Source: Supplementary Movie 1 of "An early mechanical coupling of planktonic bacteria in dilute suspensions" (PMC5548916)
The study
The authors use optical tweezers (a focused 1064 nm infrared laser that holds and moves a single cell) on bacteria in dilute liquid cultures, to probe the mechanical properties of the fluid surroundings of the cells.

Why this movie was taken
It is the first of a set of movies, each of a different bacterial species. It shows wild-type Bacillus subtilis (NCIB 3610), grown in SYM medium at 28 °C to the exponential phase (OD650 = 0.5), stored at 4 °C and filmed at room temperature. Sodium azide (7.7 mM) was added to stop the cells swimming. There is one panel, a greyscale transmitted-light view on an inverted microscope, with no fluorescent marker. The white circle marks the initial position of the optically trapped bacterium. The operator moves the trapped cell by hand, at different speeds and in different directions, to different places in the field. Recorded at about 50 frames per second; no clock is printed and the playback speed is not stated. Scale bar 15 µm.

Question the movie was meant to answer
When one trapped bacterium is moved, what, if anything, do the other bacteria in the field do, and does this depend on distance, place or speed of movement?

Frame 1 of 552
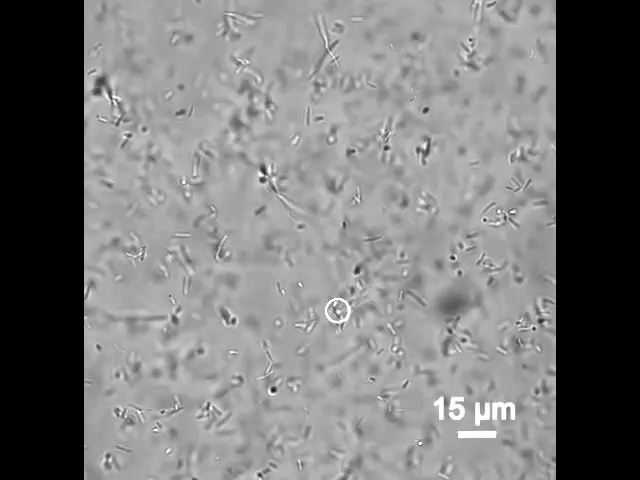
These are exponential-phase Bacillus subtilis, rod-shaped bacteria that normally swim by rotating flagella, powered by the proton motive force across the membrane. Azide blocks respiration and so should stall those motors, leaving Brownian motion, fluid flow and pulling by the trap as the likely causes of movement. B. subtilis can also grow as unseparated chains and, in biofilms, secretes exopolysaccharide, protein fibres and DNA. Such polymers would be nearly invisible in transmitted light, so the gaps between cells may look empty without being simple water.

The experiment uses one cell as a handle on its surroundings. In plain liquid, a dragged cell should carry its neighbours along weakly, less with distance, and they should stop when it stops. If elastic material links cells, selected distant cells should follow, perhaps unequally by direction, and recoil.

Now the population is at its starting state. Sharp and blurred rods show cells spread through depth; most are single or short, with a few long, filament-like objects. Many sit in loose groups, some in V-shaped pairs, separated by clearer fluid, which hints at adhesion or a shared matrix but could be incomplete separation or chance. The circled cell looks compact, probably because the trap stands the rod on end. One frame cannot reveal coupling.

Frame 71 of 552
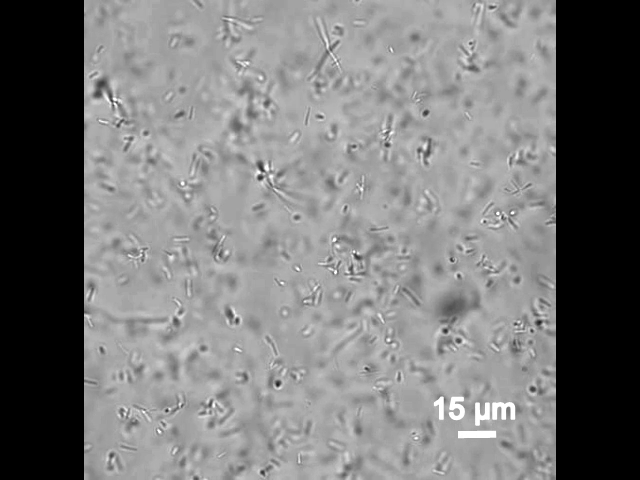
The trapped cell's surroundings respond as a loose, connected group and not as isolated cells. The population is identical through most of the interval, without even Brownian jitter, so this is probably a held opening image and says nothing about the cells. Motion shows only at the end: the trapped cell leaves its start, and a cluster of rods now sits roughly 20 µm away in the pulling direction. The V-shaped group beside its starting point follows by about 10 µm, and some single cells beside and ahead of the path shift by around 6 µm, while most distant cells barely move, which rules out stage drift.

Plain liquid would also drag near cells more than far ones, but one micrometre-scale body should carry cells several micrometres away by only a small fraction of its own path. The large shifts therefore hint at nearly invisible polymer linking the cells, though a dragged clump would stir more fluid. Recoil has not been tested yet.

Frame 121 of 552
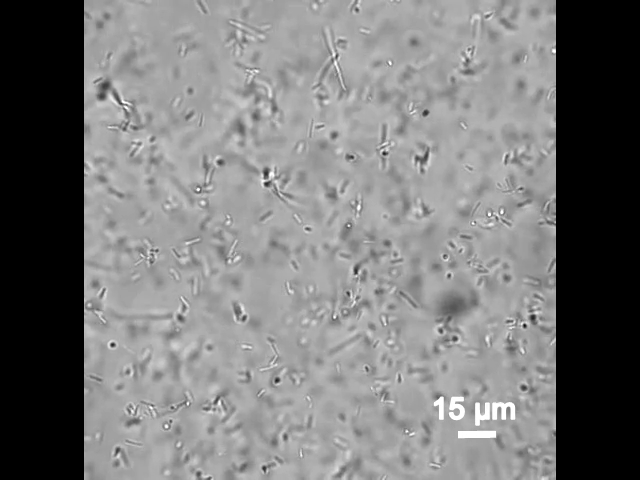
The bacteria respond as a coupled network whose reach now extends across most of the field. The cluster around the trapped cell first travels roughly 15 µm toward a small star-shaped group, then reverses and goes well past its starting position, fastest late in the interval. The star-shaped group goes with it both ways, about 5 µm out and over 10 µm back, and a larger aggregate farther off moves less, so coupling falls with distance.

The reversal alone is not elasticity, because slow viscous flow would also reverse, and the operator probably drove it. The better evidence is that cells on both sides, and some beyond the cluster, end several micrometres closer to it. Viscous flow should push cells ahead of the load away, so this suggests tensile strands drawing them in, perhaps of secreted polymer. The V-shaped group loses its outline, perhaps by tilting or being pulled apart. Recoil after release remains untested.

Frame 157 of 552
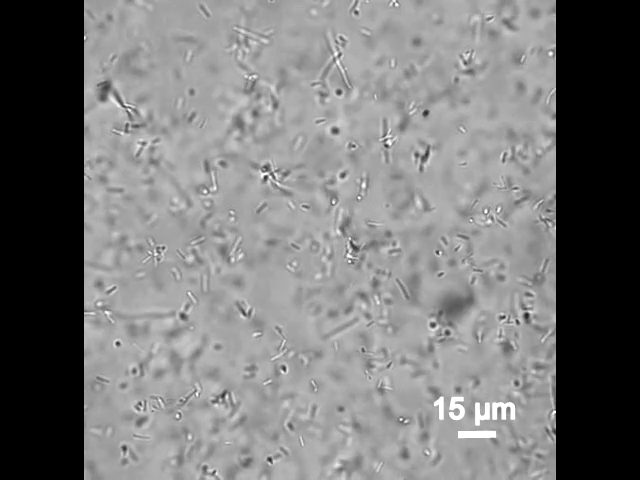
The network now deforms unevenly around its load instead of riding with it. The compact bright cell, almost certainly the trapped one, starts slowly, speeds up, then slows, covering about 45 µm along a straight path. It passes the adjoining rod cluster, which follows only 10 to 15 µm, bunches up, and is still moving as the trapped cell slows. The links therefore seem to stretch, slip or partly give way, rather than act as a rigid tether.

Neighbours are again drawn inward. Cells behind follow by about 4 µm, those on one flank move several micrometres sideways toward the path, and some far ahead shift about 2 µm back toward the oncoming cell, which simple viscous drag would not do. Much of the star-shaped group's shift comes early, while the trapped cell barely moves, so it is perhaps a delayed response to the previous pull. Some aggregates nearer the path stay nearly still, suggesting patchy linkage or attachment to the glass.

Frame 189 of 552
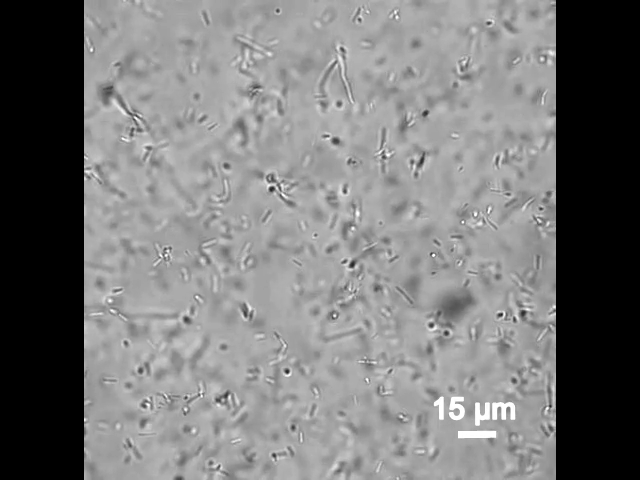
The network is pulled back the other way, and its links have evidently survived the previous stroke. The trapped cell turns near frame 160, accelerates back and reaches the opposite turning point, about 45 µm away, as the interval ends. The film is cut at frame 181: that cell jumps about 20 µm and neighbours shift all at once, so much of the fast part of the stroke is missing and the followers' timing there cannot be read. Across the interval the adjoining rod cluster shifts roughly 15 µm and spreads out, as if its connections were loose and extensible.

Before the cut, the followers show a delay. After the trapped cell turns, cells within about 50 µm keep going the old way for another four to six frames before reversing. Plain viscous flow would reverse together with the body driving it, so this lag favours viscoelastic links. The star-shaped group, tens of micrometres behind, then follows by 4 to 5 µm, and the crossed filaments become an inverted V, so they are rotated or tilted as well as carried.

The end of the interval is only the next turning point, not a pause, so recoil is not tested.

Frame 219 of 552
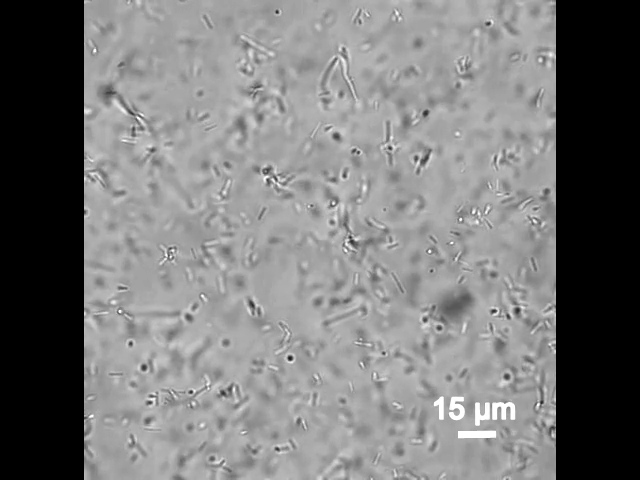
The network now carries load in the opposite direction once more. The trapped cell starts gently, moves fastest in mid-stroke and slows, covering about 44 µm past the adjoining rod cluster. The cluster follows only 15 to 20 µm and bunches again, so its links evidently survive repeated stretching. Single and bent rods 20 to 30 µm behind the start follow by 5 to 7 µm, and cells over 60 µm to either side move inward by 2 to 3 µm.

Two groups just ahead, including the star-shaped one, instead shift about 3 µm forward and outward, while a few far cells come back by 1 to 2 µm. The outward shift could be viscous push or elastic relaxation from the previous pull. Inward movement behind a load is less diagnostic than I implied, because viscous flow also converges there; its size and reach favour polymer links more. The trapped cell has not clearly stopped, so recoil remains untested.

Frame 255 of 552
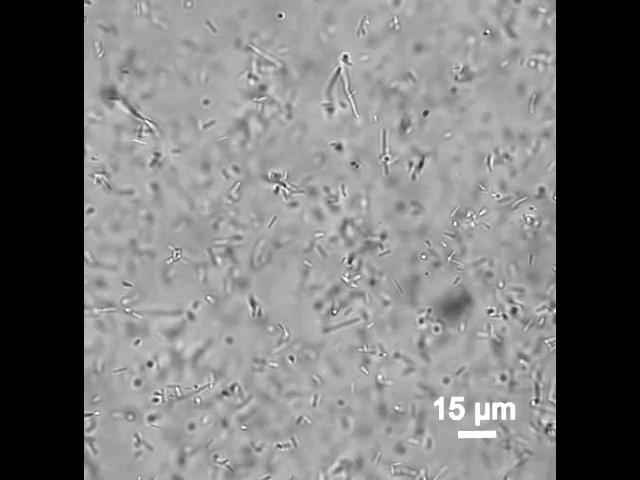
The network transmits another reversed pull at about its earlier strength, so repeated strokes have not visibly worn down its links. The trapped cell first holds nearly still, completing the last stroke, and its neighbours show no recoil. It then accelerates back about 43 µm, slowing slightly at the end. The adjoining cluster hardly responds until the cell approaches, then follows about 14 µm and spreads out, leaving some rods behind, as if loosely tethered.

The inverted-V filaments, almost 50 µm behind the start, follow by 4 to 7 µm, and the cross-shaped group by about 4 µm, mostly during the fastest stretch. A micrometre-sized cell in plain liquid should move them by less than 1 µm, and even the dragged cluster should add only a little, so shared polymer remains the better explanation. Flank cells, including the star-shaped group, move inward by 2 to 5 µm, while a long horizontal filament barely shifts, suggesting patchy linkage or anchoring.

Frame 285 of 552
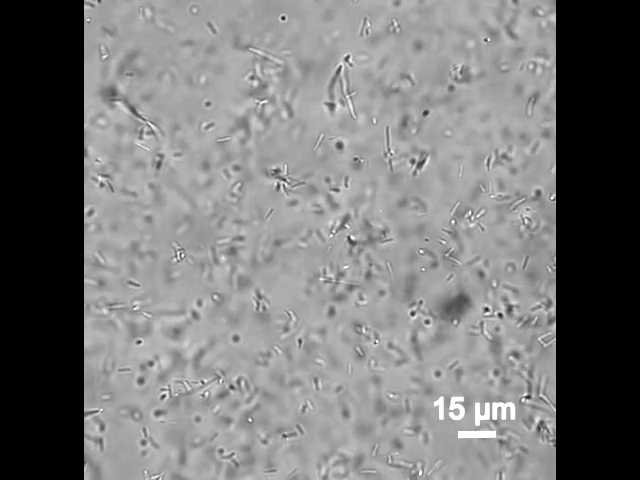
The network takes the load in the reverse direction again, and this time the pull runs strongly into cells behind it. The trapped cell creeps about 2 µm further, holds, then accelerates back about 30 µm toward the adjoining rod cluster, where its outline becomes hard to separate from other rods. During the hold its followers show no visible recoil, though the trap could still keep the links taut.

A filament beside the turning point follows by about 15 µm, turning more crosswise to the path and sharpening, so it rotates as it is towed. The adjoining cluster moves about 9 µm. Small groups 35 to 55 µm behind the start still follow by 5 to 7 µm, and those on the flanks behind converge by 3 to 5 µm. Much of this comes late, consistent with slack or viscoelastic links tightening. Cells beside the leading end shift forward about 3 µm, while the inverted-V filaments farther ahead barely respond, so transmission remains uneven.

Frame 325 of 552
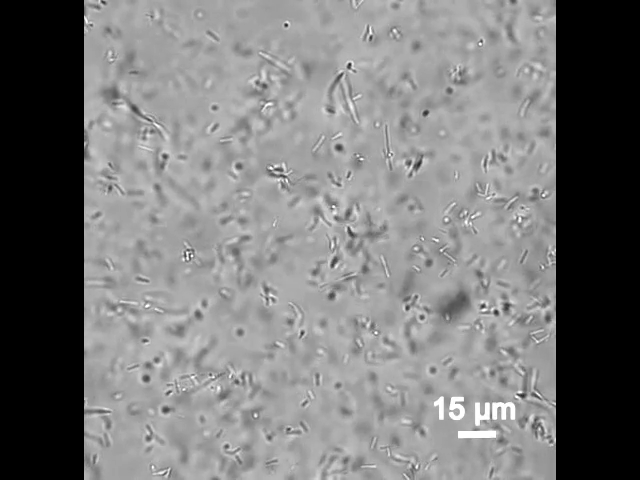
The network is now shaken instead of slowly pulled, and it follows less. The trapped cell finishes its slow stroke with about 12 µm more. From frame 297 it swings back and forth over the same 45 µm about ten times faster, one cycle every seven to eight frames, and makes almost four cycles. Distant cells flicker at their earlier rate, so the film has not simply been speeded up.

Neighbours swing in every cycle. The crosswise filament is carried to and fro and ends tilted, and cluster rods become strung out along the pull. Typical cells 25 to 65 µm away swing only 0.8 to 1.3 µm, against 1.4 to 2 µm in the slow strokes, and they reverse almost together with the trapped cell, whereas before they trailed it by several frames. Viscous flow alone should carry them equally far at any speed, without lag. This dependence on speed therefore favours a viscoelastic medium, such as polymer in liquid, although a looser grip on the cluster could also lower transmission.

Cells on nearly all sides also creep inward by about 1 µm during the fast cycles, and the round aggregate about 60 µm away by nearly 4 µm over the whole interval. Tension fits, but a vertical pull or laser heating could contribute.

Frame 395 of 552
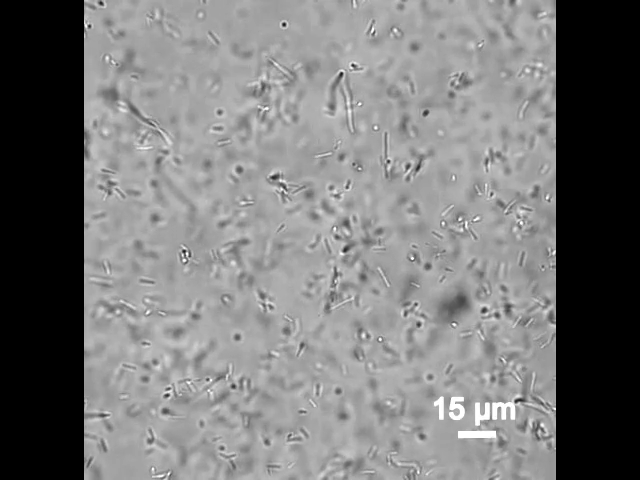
The network is shaken for about one and a half more fast cycles, then is no longer driven and slowly relaxes outward. The trapped cell's swing ends at a turning point near frame 337, with the tilted filament and the adjoining rods drawn along the pull into a strand about 15 µm long. The trapped cell is no longer distinguishable, probably hidden among these rods, and whether the trap still holds it is not visible.

Nothing snaps back: over the first few frames cells move less than 0.2 µm. Then most cells 25 to 75 µm away creep outward by about 1 µm, faster at first, and the round aggregate by about 2 µm, reversing part of the inward creep of the earlier strokes. Plain viscous fluid would simply stop, so this favours stored strain slowly recovering in a viscoelastic network; the strand persists, so much of the deformation does not recover. The branched filaments hardly move and the straight filament drifts slightly inward, which speaks against a pure magnification change. A laser switched off, ending local heating, or a slow change in depth could also contribute.

Several small rods keep turning in place, probably by Brownian motion, so any links leave them free to rotate.

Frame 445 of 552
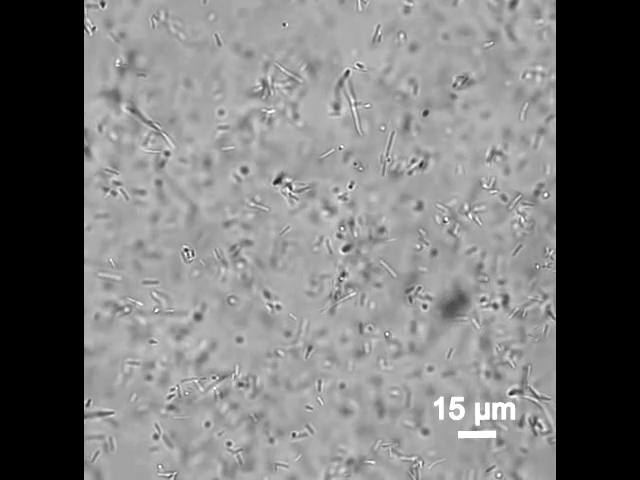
The network is driven at a second place, about 45 µm from the first, and responds there too, so the coupling is not special to the first cluster. Cells first continue their slow outward creep. At frame 410 a group of rods near the new site shifts about 8 µm within one frame. At frame 412 a rod lying just beyond it tips up into a compact bright spot and begins to swing, so this is probably a newly captured cell stood on end by the trap.

It swings over about 47 µm at the fast rate, a little more than four cycles by the end, passing repeatedly through the rod group, which is carried to and fro and rearranged. Cells within about 45 µm typically swing 1 to 3 µm, those beyond 65 µm only a few tenths of a micrometre, so transmission falls with distance much as in fast shaking at the first site. It is too fast a drive to compare with slow strokes here.

Once the swinging starts, outward creep turns into inward creep again: cells on most sides, including those far behind the first site, drift about 1 µm toward the new region. This reversal links the gathering to the active trap, through tension in shared polymer or through an effect of the laser itself.

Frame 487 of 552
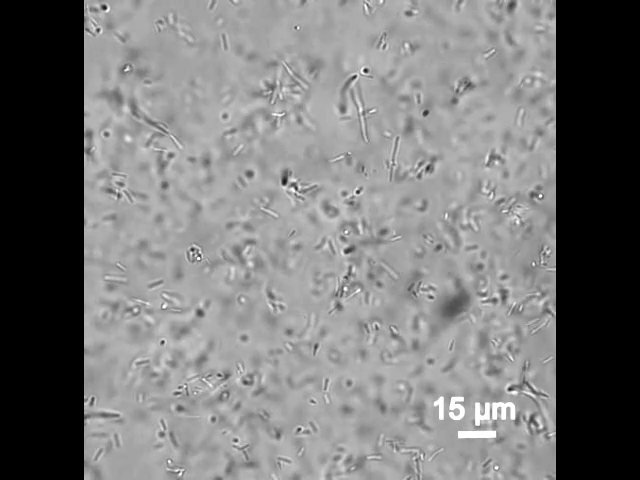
The network is shaken through about four more fast cycles, then left undriven while it keeps gathering. The trapped cell swings over about 47 µm until frame 475 and stops at a turning point beside the rod group. Over the next frames its compact bright spot begins to elongate, as an upright rod does when it tips over, so the trap is probably letting it go.

Neighbours swing with each cycle and stop when it stops, without a visible jump back. Unlike in the first pause, most cells do not creep outward: they continue slowly inward, by about half a micrometre in the last eleven frames, at much the same pace as during the shaking. Over the whole interval the round aggregate and the star-shaped group come in by about 2 µm and the inverted-V filaments by about 3 µm.

Inward creep that goes on without strokes cannot be produced by the strokes alone. Polymer still under tension could go on contracting, but a flow or a pull caused by the laser, if it is still on nearby, would do the same. Groups close to the site move least, as expected near the centre of gathering.

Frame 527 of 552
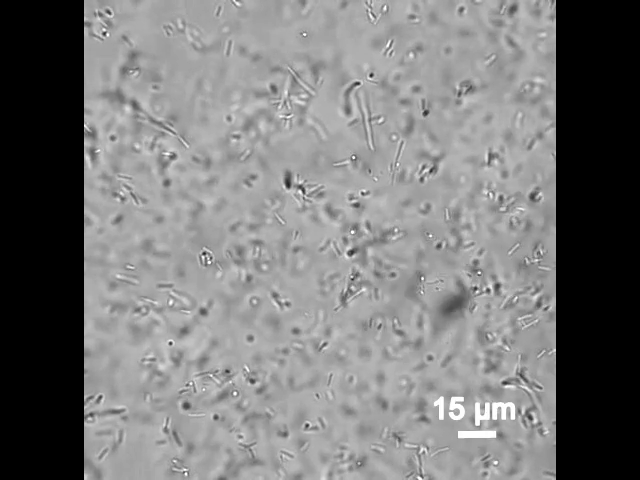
The network gathers while undriven, then is shaken in a new direction. Until about frame 505 no cell is being moved. The formerly trapped cell goes from an upright spot to a rod lying flat, so it has almost certainly been released, yet cells on most sides still creep toward the second site at the earlier pace. Release of that cell therefore does not make the network spring outward.

At frame 506 a compact spot appears beside the rods on the far side of this site, probably another captured cell. It begins to swing crosswise to all earlier strokes, over about 46 µm and again at the fast rate, for nearly three cycles. Neighbours within about 40 µm now swing along the new line by 1 to 1.5 µm, with only a few tenths of a micrometre across it, and those beyond 60 µm by about 0.3 µm. The surroundings thus transmit pulling in either direction.

Over the interval the round aggregate on the far flank comes in by about 4 µm, the inverted-V filaments by about 3 µm and the star-shaped group by about 2 µm. Shared polymer under tension remains possible, but since this creep needs neither strokes nor the held cell, laser-driven flow or heating is a serious alternative.

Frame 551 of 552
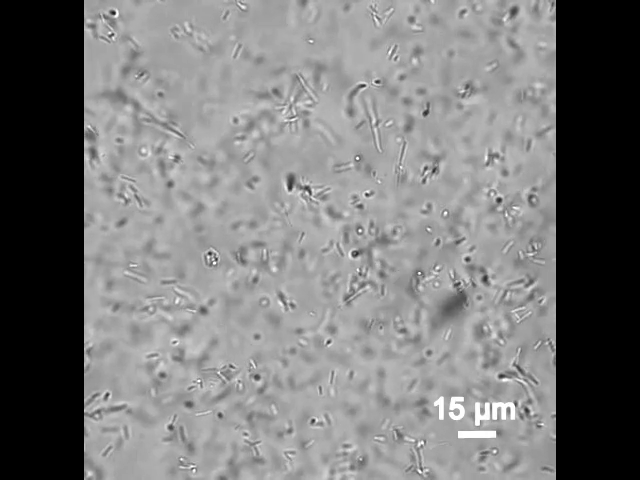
The network is still being shaken crosswise when the film ends, and cells are still gathering. The trapped cell, a compact bright spot, keeps swinging over about 46 µm for roughly three more fast cycles, passing the small rod groups on either side of the site. They swing back and forth with it by 1 to 3 µm, and more distant cells by a few tenths of a micrometre, so transmission has not visibly failed after many cycles.

Cells on nearly all sides end closer: the round aggregate and the inverted-V filaments by about 2.5 µm, the star-shaped group by 1 to 2 µm. A good part of this comes in one step at frame 543, when cells across the field shift inward and many change focus together. That is probably another cut in the film, with more material having moved meanwhile, and not a sudden contraction. More rods are sharp within the group afterwards, consistent with gathering in depth or a changed focal level.

The net inward movement continues through reversing strokes, which viscous flow alone should largely cancel. It fits polymer being gathered, or a steady effect of the laser. Azide-treated cells are thus probably passive loads; polymer identity remains unproven.

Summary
These azide-treated *Bacillus subtilis* cells behave as passive loads in a soft, nearly invisible medium, not as independent particles. No times are printed, so I use frame numbers. The opening image is held to frame 56. To about frame 296 the trapped cell makes slow, regular strokes of about 46 µm, 75 frames per cycle, with a cut at frame 181. A neighbouring rod cluster follows by 10 to 20 µm, and cells 25 to 65 µm away typically by 1 to 2 µm, some by 4 to 7 µm. From frames 297 to 337 the same stroke is repeated ten times faster, and the followers swing only about half to two thirds as far. Driving then stops, and most cells creep back outward by about 1 µm by frame 408. A second cell, about 45 µm away, is shaken fast (frames 412–475), and after a pause probably a third, crosswise (from frame 506); neighbours follow each. Despite the reversals cells gather: the round aggregate has moved inward by about 20 µm since frame 157, and the crossed filaments and star-shaped group by about 15 to 22 µm since frame 57. A viscoelastic network of shared polymer explains most of this. Extracellular DNA is one candidate: in dilute exponential-phase *B. subtilis*, DNase almost abolished small aggregates (PMC9966259). It was not seen here.

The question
Other bacteria follow the trapped cell, clearly to over 50 µm. Response falls with distance but is uneven. It does not depend on one special place or direction, since a second site and a crosswise drive work too (frames 412–475 and 506–552). It does depend on speed. In slow strokes followers reverse several frames after the trapped cell, about 20 degrees of a cycle, and swing further; in fast strokes they reverse almost with it and swing less (frames 157–325). Plain viscous flow would give neither the lag nor the loss, so viscoelastic coupling is well supported, although a changed grip on the cluster could contribute. The slow outward creep after frame 337 looks like partial elastic recovery, but the moment of release was not seen. In the paper's companion movie of two isolated *B. subtilis* cells, a freed cell 12 to 19 µm away swings about 2.7 µm with a 9 µm stroke, so neighbours respond even without a visible cluster.

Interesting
1. Inward creep accompanies all the strokes, reverses in the first pause (frames 338–408), yet continues in the second (476–505), after the trapped cell has tipped flat. So strokes alone do not cause it. Tension in the network, laser heating or flow, or a pull in depth are all possible. I am sure of the movement, not of the cause. Track cells in three dimensions with the laser on but no cell trapped, then shuttered, and repeat after DNase or in exopolysaccharide or matrix-protein mutants.

2. The round aggregate changes from an open star of rods (frame 157) to a compact, ring-like rosette (frames 445 and 551). Tension might compact clusters held by polymer, but tilting of the rods could look the same. Confidence is low. Confocal stacks of membrane-stained cells during pulling would separate these.

3. A branched filament bundle far to one side appears to lengthen and ends pointing roughly toward the worked region (frames 1, 285, 551). Filaments or cell chains may be load-bearing parts that reveal the direction of tension. Confidence is moderate for alignment and low for stretching. Measure orientation against pull direction, with labelled DNA and exopolysaccharide, and compare non-chaining mutants.

